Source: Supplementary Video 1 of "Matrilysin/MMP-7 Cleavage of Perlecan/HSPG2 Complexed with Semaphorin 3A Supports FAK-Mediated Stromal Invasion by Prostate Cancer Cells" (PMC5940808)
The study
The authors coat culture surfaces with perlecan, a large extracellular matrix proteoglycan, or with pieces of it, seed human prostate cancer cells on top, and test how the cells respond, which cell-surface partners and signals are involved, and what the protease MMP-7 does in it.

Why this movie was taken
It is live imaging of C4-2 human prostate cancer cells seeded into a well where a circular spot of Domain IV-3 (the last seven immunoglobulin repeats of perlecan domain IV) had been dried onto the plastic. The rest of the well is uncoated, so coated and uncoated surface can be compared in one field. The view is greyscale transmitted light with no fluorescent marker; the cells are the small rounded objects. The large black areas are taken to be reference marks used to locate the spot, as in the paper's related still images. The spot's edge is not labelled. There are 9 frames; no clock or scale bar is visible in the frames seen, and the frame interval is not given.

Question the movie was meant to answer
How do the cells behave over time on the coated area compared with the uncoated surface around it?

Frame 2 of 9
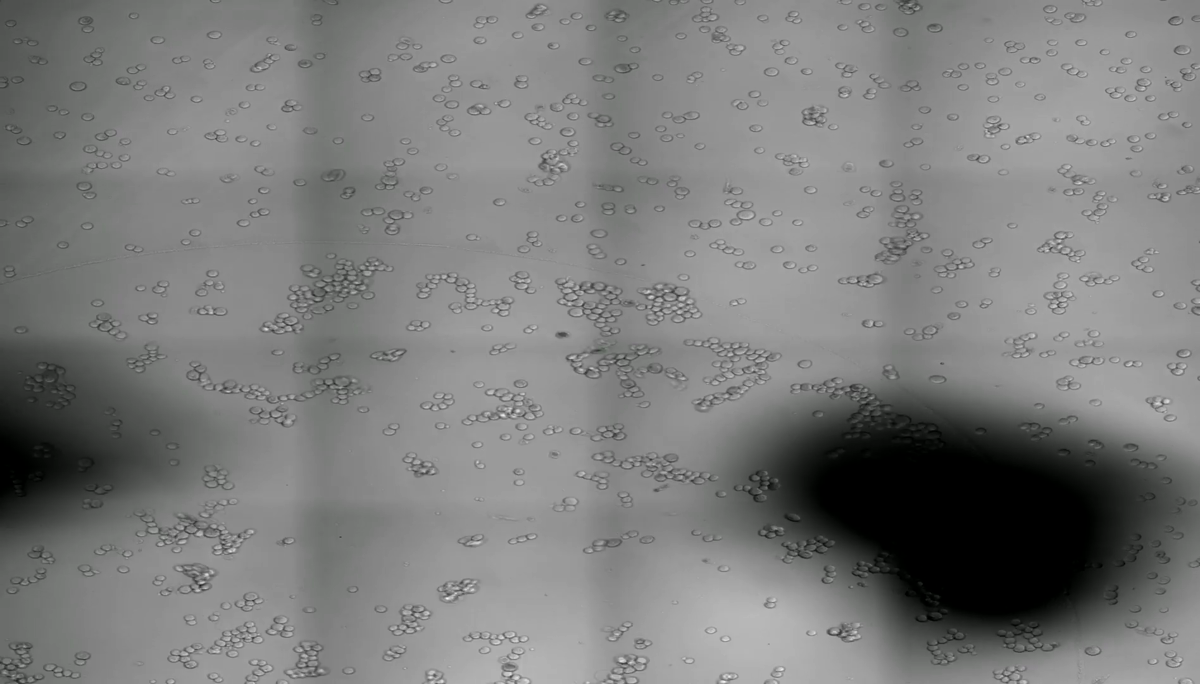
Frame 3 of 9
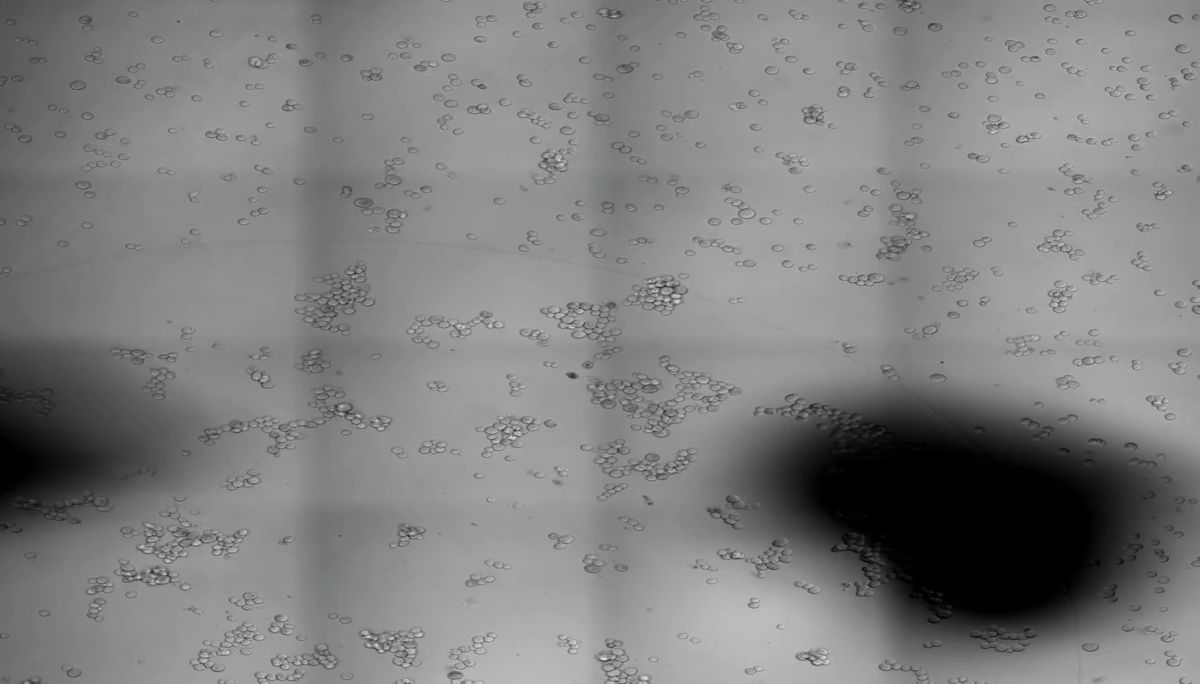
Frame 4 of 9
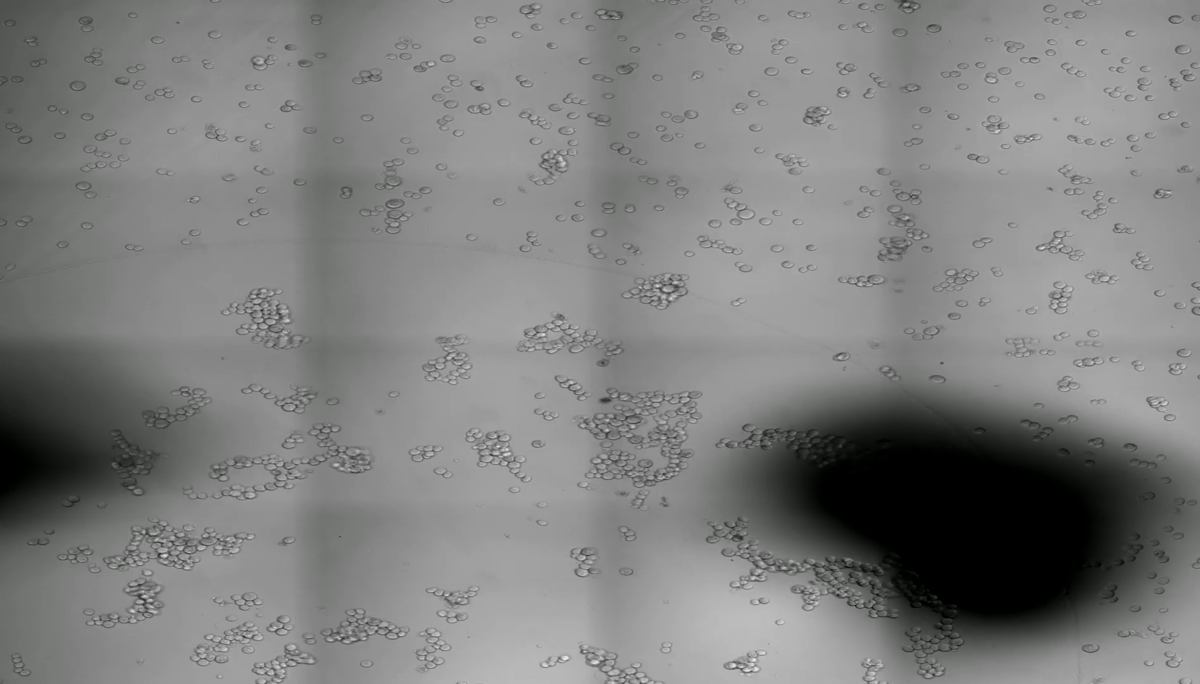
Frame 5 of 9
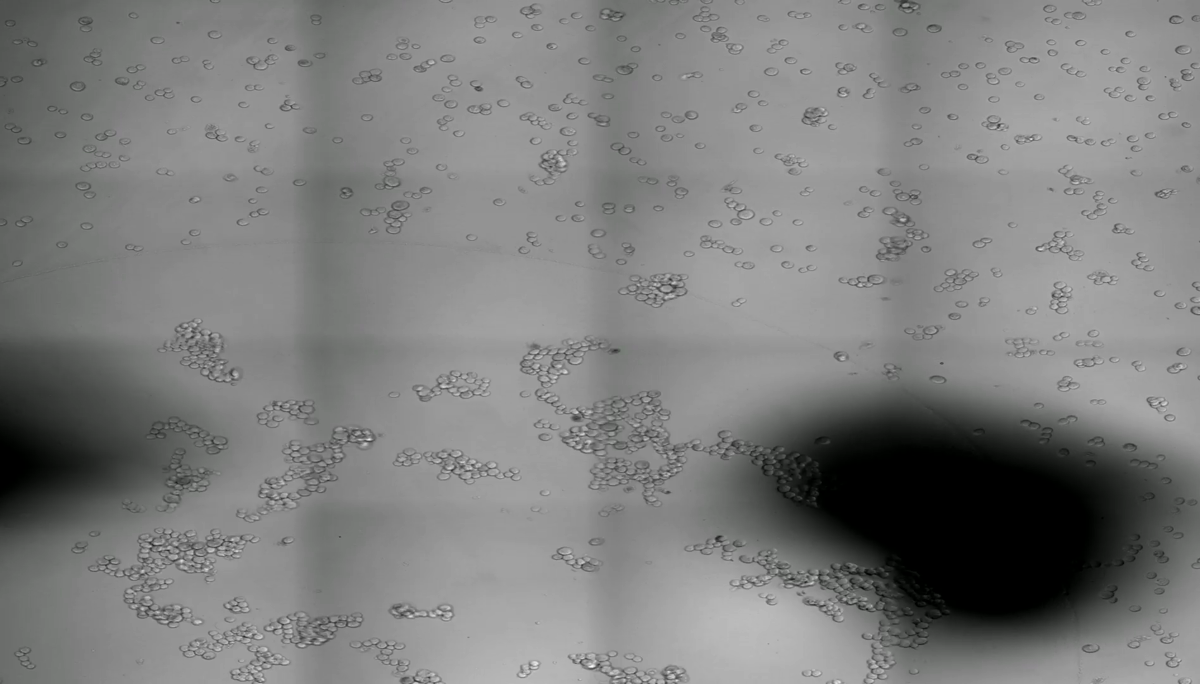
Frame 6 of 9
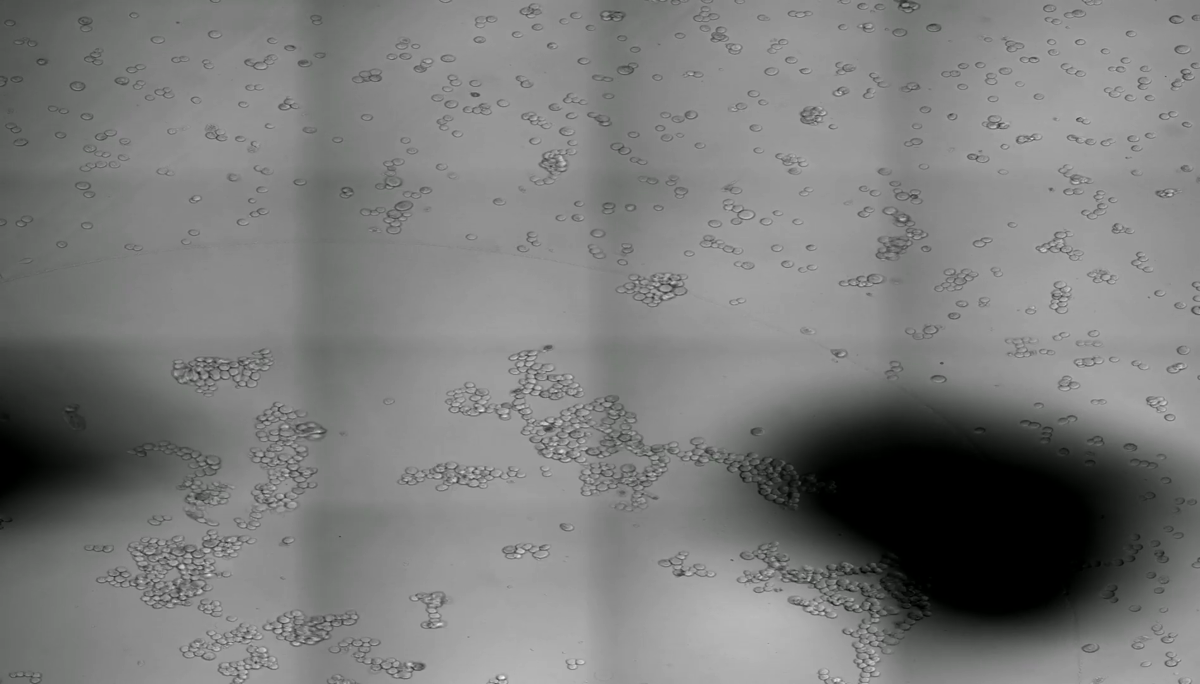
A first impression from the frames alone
One aggregate moves outward, straddles the arc and is then pinned for the rest of the movie. Seen: this aggregate forms from the rim row, moves opposite to most neighbours between frames 2 and 3, and then keeps almost the same place and outline through frame 9, while groups only a few diameters further in travel and turn. Its cells stay rounded and do not visibly spread onto the plastic. Inference: a few cells touching uncoated surface may anchor the whole cohesive group, so the boundary acts as a trap. If so, contact with plastic gives grip without dissolving the cell-cell contacts.

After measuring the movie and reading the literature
Cell clump hooked on the coating's edge
On a spot of cell-repelling matrix protein, 1 of about 8 rim clumps of prostate cancer cells reached over the spot's edge onto bare plastic and stayed, its outer end still and its inner end swinging, while the other 7 or so moved away inward; what holds it was not tested.

The cause is untested: no contact structure can be seen in transmitted light, there is one straddling aggregate, and there is no second movie. What follows is about that one group.

Perlecan Domain IV-3 makes prostate cancer cells stick to each other rather than to the dish, so a spot of it clears itself. The question is what happens to a group that reaches the edge.

The observation holds. After a 2-px drift correction, an aggregate from the row of cells inside the arc moved outward in frames 2-4: from 17.7 to 5.7 px inside the line on average, its plastic-side share rising from 7% to 32%. It then stayed within about 6 px to frame 9. It is 1 of about 8 rim groups, and the only one still within 60 px of the line in frames 4-9.

It is not rigid, and that is the best evidence about what holds it. Path length falls from 17 px at the coated end to 3.9 px at the plastic end, the level of four clumps on plastic. Frame 4-7 displacement follows distance from the arc (r = -0.96, at three window sizes), even at matched horizontal position, and the fitted pivot lies on plastic. The gradient appears in 4 of 5 intervals. It is absent in 5 of 6 plastic clumps and in both interior groups tested. Against it: one interval with little motion shows no gradient, one plastic clump shows a weaker one, and the outer end itself moves 1.7 px in the last interval. So the group behaves like a raft moored at its outer part. Adhesion to plastic is the likely cause, perhaps through a stationary plastic cell that joined in frames 3-4.

The wider claim, that the boundary is a trap, is not supported. In frame 1, 8 of 12 rim components reach the line or nearly so, and only one leaves a group there.

The paper reports clustering, avoidance and a 72-h border ring; the video legend says no more. Fig 3D probably shows the same spot, with a compact aggregate on the same stretch of arc about 300 um away by rough mapping; whether it is the same group is unknown. The nearest opened paper describes aggregates with a pinned contact line at an adhesive micropattern's edge. What is left as new is one aggregate lying mainly on the repellent side and held from outside: a small example of a known kind. Counting straddlers on many spots, with contact imaging, would test the rule.

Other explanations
1. Held only by cell-cell adhesion to the one cell already stuck on plastic (0.25 as sole anchor; this is a form of the best explanation, not exclusive of it). For: that cell is fixed in frames 1-3 and part of the group from frame 4, when the group settles. Against: several of the group's own cells are past the line in frame 3.
2. Pinning by the ridge of dried protein (0.12). For: the arc is a visible line. Against: most frame-1 rim components abut it and left; the fitted pivot is beyond the line.
3. No anchor; the group sits in still liquid (0.07). For: little motion in interval 7-8. Against: its coated end swings while its plastic end does not, at the same x.
4. Artefact of stitching, drift or repeated frames (<0.02): drift about 2 px, all frames differ.
5. The outward move itself could be crawling toward plastic, being pulled by plastic cells, rounding-up or flow: not separable at this frame rate. Rounding-up alone would not push the outer edge 12 px further out.

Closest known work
Nearest opened outside the source: PMC11285874 (passages): aggregates on adhesive micropatterns have a pinned contact line at the adhesive/non-adhesive boundary. Same: an adhesive boundary fixes an aggregate. Differs: those sit on the adhesive island, spread a monolayer and are confined; here the group lies mainly on the repellent side, unspread, and appears held by its outer part. What is left as new is that configuration, once, on perlecan Domain IV-3.
PMC5940808 (source, passages): same cells, spot and border effect; no anchored straddling group described.
PMC8004947 (passages): C4-2 microtumors stay cohesive with perlecan; no surface boundary in the passages read.
PMC7954790 (passages): collective haptotaxis on fibronectin gradients; no match to anchored groups.
PMC7017285 (abstract only): tyrosine-phosphorylated proteins and FAK along the inner border of adhesive micropatterns in fibroblasts; no groups.

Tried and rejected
A first segmentation merged the aggregate with neighbours in frames 1-3; a tighter one was used. Template tracking of single objects near the aggregate was unreliable across frames 3-4 (scores 0.44-0.52) and is not used. One flow run returned nothing and was rerun. Control regressions on 6 plastic clumps and 2 interior groups: 1 plastic clump gave a partial gradient. A circle fit to the arc left residuals up to 8 px because the image is squashed (cells 13 x 8 px), so a polynomial arc was used and pixel distances are anisotropic. Identity with the aggregate in Fig 3D was tried by landmark mapping and not established. A triplet near (892,370) tracks poorly (0.44); a doublet on the arc near (843,355) came from the plastic side and stayed. Neither tests whether groups leaving the coating are caught.

